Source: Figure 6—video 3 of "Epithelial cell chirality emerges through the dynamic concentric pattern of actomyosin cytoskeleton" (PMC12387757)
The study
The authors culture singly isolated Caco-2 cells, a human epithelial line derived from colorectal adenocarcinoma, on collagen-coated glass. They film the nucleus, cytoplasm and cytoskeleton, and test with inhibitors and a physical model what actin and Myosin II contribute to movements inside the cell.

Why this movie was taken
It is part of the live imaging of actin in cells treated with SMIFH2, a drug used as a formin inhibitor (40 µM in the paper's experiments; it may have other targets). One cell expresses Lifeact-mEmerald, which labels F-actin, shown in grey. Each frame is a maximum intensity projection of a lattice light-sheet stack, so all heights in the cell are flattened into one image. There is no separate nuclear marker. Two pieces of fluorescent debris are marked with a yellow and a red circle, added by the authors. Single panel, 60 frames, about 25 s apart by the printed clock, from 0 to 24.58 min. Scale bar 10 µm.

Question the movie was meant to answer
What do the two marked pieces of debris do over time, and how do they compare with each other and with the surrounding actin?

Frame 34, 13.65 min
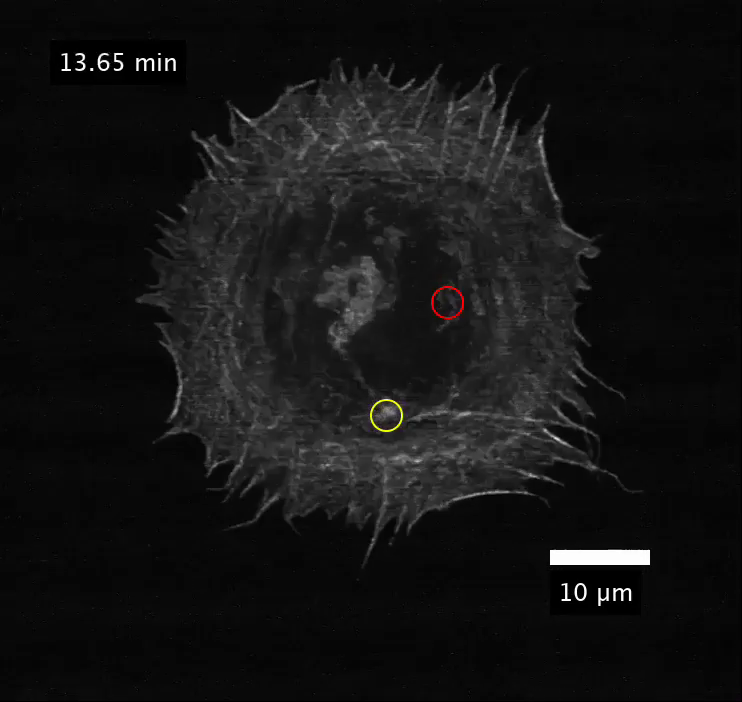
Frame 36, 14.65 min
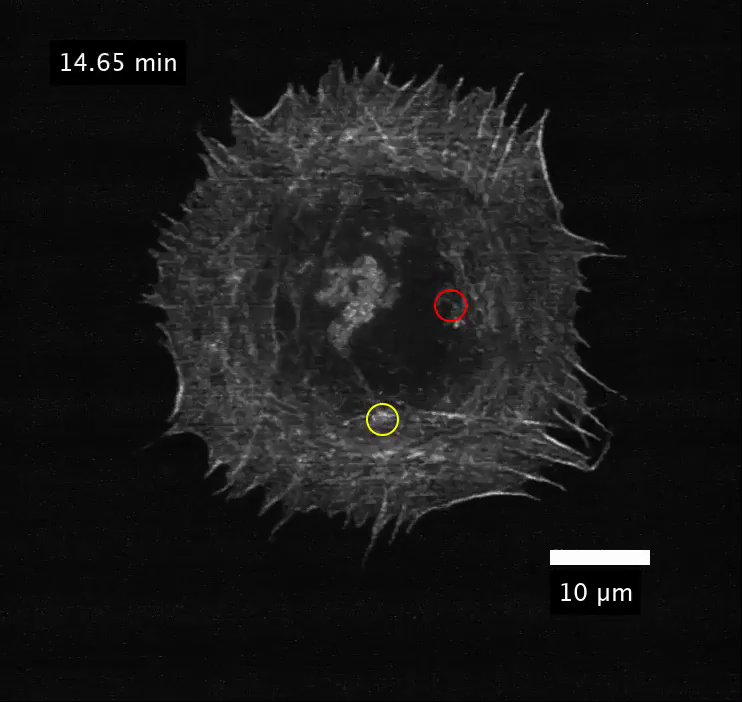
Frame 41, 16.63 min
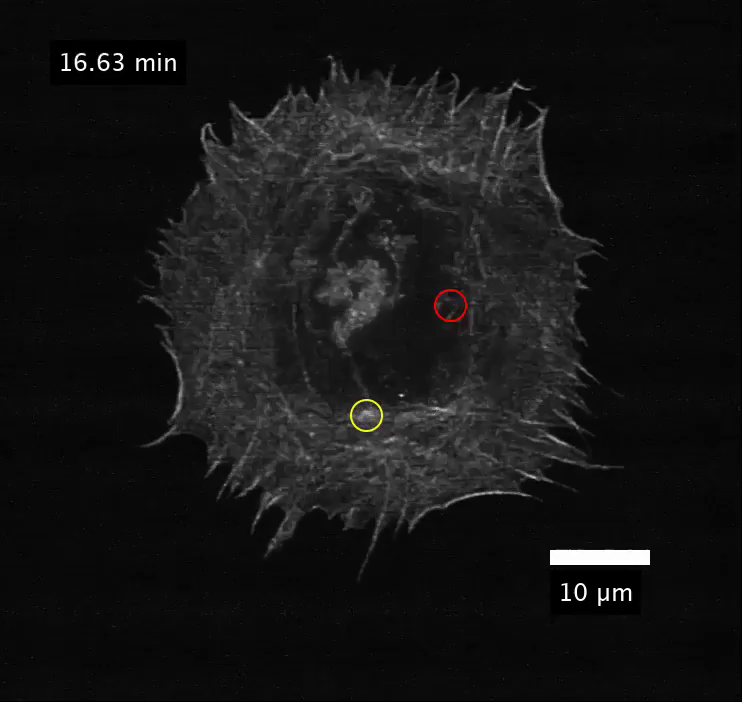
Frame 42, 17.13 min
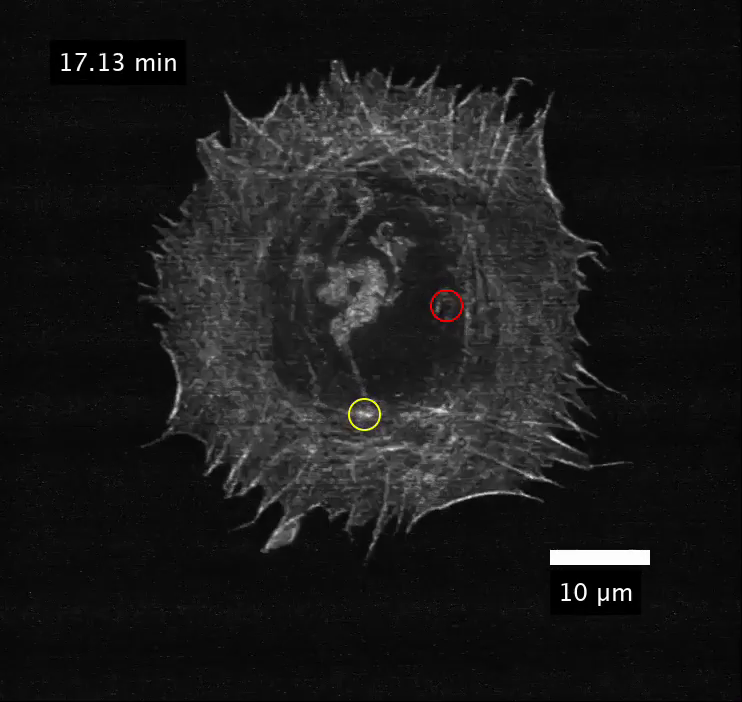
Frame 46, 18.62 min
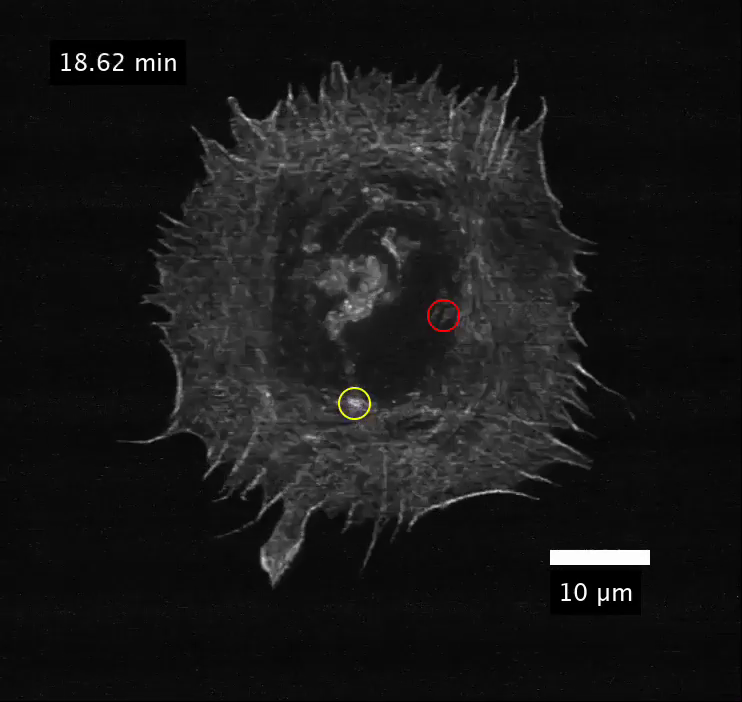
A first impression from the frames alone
A round actin-poor hole opens in the central clump and stays close to the pivot as the clump turns. Seen: until about 12 min the clump is an irregular solid mass with a tail. From about 12.4 min it shows a dark hole roughly 1 µm wide, and later reads as a C or ring. The hole is clear at 12.41, 13.40, 17.13, 17.87, 20.85, 21.60 and 23.33 min and fainter in smoother frames. It moves by about 1 µm or less and lies within about 3 µm of the cell centroid, while ring actin turns around it by tens of degrees. The notes treat the clump as a solid tracer. Established: epithelial cells can carry actin-rich microvillar patches on the dorsal surface, and Caco-2 cells can form actin-lined vacuolar apical compartments. Inference: the hole could be an actin-cleared site over a centrosome or cilium base, a vacuole mouth, or a gap left as the clump and its tail fold into a C. A centrosome at the pivot would mean the hub of the circulation is an organised centre and not only a geometric one.

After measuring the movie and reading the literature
Gap in actin clump turns with the clump
In one drug-treated cell, a dark gap just over one micrometre wide in the bright central actin clump is carried along as the clump turns about a point roughly two micrometres away, so the gap is probably not the hub; what the gap is remains untested.

What could not be tested comes first. The movie is a one-colour projection of one cell. There are no side sections and no centrosome, membrane or nuclear marker, so the cause of the hole cannot be decided here.

What is seen. The bright mass in the middle of the cell is a lobed, granular cluster of F-actin with a tail. It contains a real dark hole: a pit there ranks first in 58 of 60 frames. The hole is about 1.1-1.7 µm across, with a floor about half as bright as its surroundings but above background.

Two parts of the first description need changing. The hole does not open in a solid mass at 12.4 min. A shallower pit is visible from the first few minutes, shifts by about 1.2 µm within the clump between frames 25 and 33, then settles and deepens. One gap may have moved, or one may have closed beside another that opened.

The hole is also near the centre without being the pivot. With the hole masked, the clump turns clockwise by 33-37 degrees over frames 31-60. Its fixed point lies at about (370,303), close to the cell centroid, and 2.2-2.5 µm from the hole in 6 of 6 fits. In 18 of 20 short steps the surrounding clump predicts the hole better than assuming that it stands still. It stays close because a point this near the pivot, turned by some 35 degrees, moves little.

Some measurements go against this. Over frames 1-31 the fitted pivot is nearer, 1.3-1.7 µm. Frames 1-13 are unstable. Over the whole movie a single rigid motion predicts the hole worse than no motion. Circles fitted to the two debris tracks disagree. The passenger reading rests on the short steps and the late half.

What is inferred. The simplest cause is a gap between lobes of the cluster, at about 65%. An actin-cleared centrosome or cilium site (13%) or a vacuole (12%) remains possible, because the late hole is mostly closed and stable in the clump for about 10 minutes, and either would also be carried along. That it marks the hub is unlikely (3%).

None of five other movies shows such a hole, but none has a compact clump, so repetition is untested. The source paper, the only paper opened, measures the debris and mentions 'blobs of actin'; its map of this cell masks part of the clump. Author response image 2 and Figure 6-video 1 were not opened, as calls ran out. The hole was not found described, but appears ordinary.

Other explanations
1. Actin-cleared site over a docked centrosome or cilium base, carried with the surface: about 13%. For: about 1.4 µm, late stability, deepening; actin clearing for cilium growth is known in polarised epithelia (abstract only). Against: the gap shifts inside the clump between frames 25 and 33. No marker. Video 3 shows no evident microtubule aster at the pivot, but in a different, untreated cell, so that is weak.

2. Mouth or lumen of an actin-lined vacuole, or a vacuole pressing from below: about 12%. For: vacuole-like bodies in other SMIFH2 cells (DIC; rings). Against: no distinct continuous actin rim. Untested without membrane dye.

3. Projection effect of a folded or tilted sheet: about 7%. For: all heights are flattened. Against: the hole stays put in the clump frame while the clump turns about 27 deg (frames 33-57).

4. The hole marks the hub of the circulation: about 3%. Against: 6 of 6 late fits put the pivot 2.2-2.5 µm away. For: the early fits (frames 1-31) are nearer, 1.3-1.7 µm.

5. Noise or compression: excluded for practical purposes; top-ranked in 58 of 60 frames and co-moving in 18 of 20 steps.

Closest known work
PMC12387757 (source; the only paper opened, in passages): same cell, circulating actin blobs and debris. What is left as new: the hole in the clump, and the clump's own rotation centre and rate.

The following were seen only as search abstracts, not opened:
PMC5761853: Caco-2 microvilli arrange in clusters, then a lattice. Same: clustered actin protrusions, so gaps are expected. Differs: differentiated cells on filters, no rotation.
PMC10499034: Rab19-mediated clearing of apical cortical actin for cilium growth. Same: an actin-poor site. Differs: polarised monolayer, known ciliogenesis.
PMC13547361: vacuolar apical compartments with a microvilli-rich cortex. Same: an actin-lined cavity is conceivable. Differs: characterised organelles in lumen formation.

No hole in a rotating actin clump was found in six title/abstract searches; this is a limited search.

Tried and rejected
1. Whole-clump registration in 10-frame jumps: scattered fixed points. Replaced by short composed steps with the hole masked; these agree in 6 of 6 settings for frames 31-60, but not for frames 1-13.
2. One rigid motion for the whole movie: predicts the hole's end position worse than no motion (about 1.4-1.9 against 0.8 µm), so co-motion is claimed for short steps and late frames only.
3. Debris-orbit centre as the pivot: the two circle fits disagree, so not relied on.
4. 'Solid until 12 min': rejected, a pit is visible earlier.
5. Five other movies as controls: no compact clump in any, so uninformative.

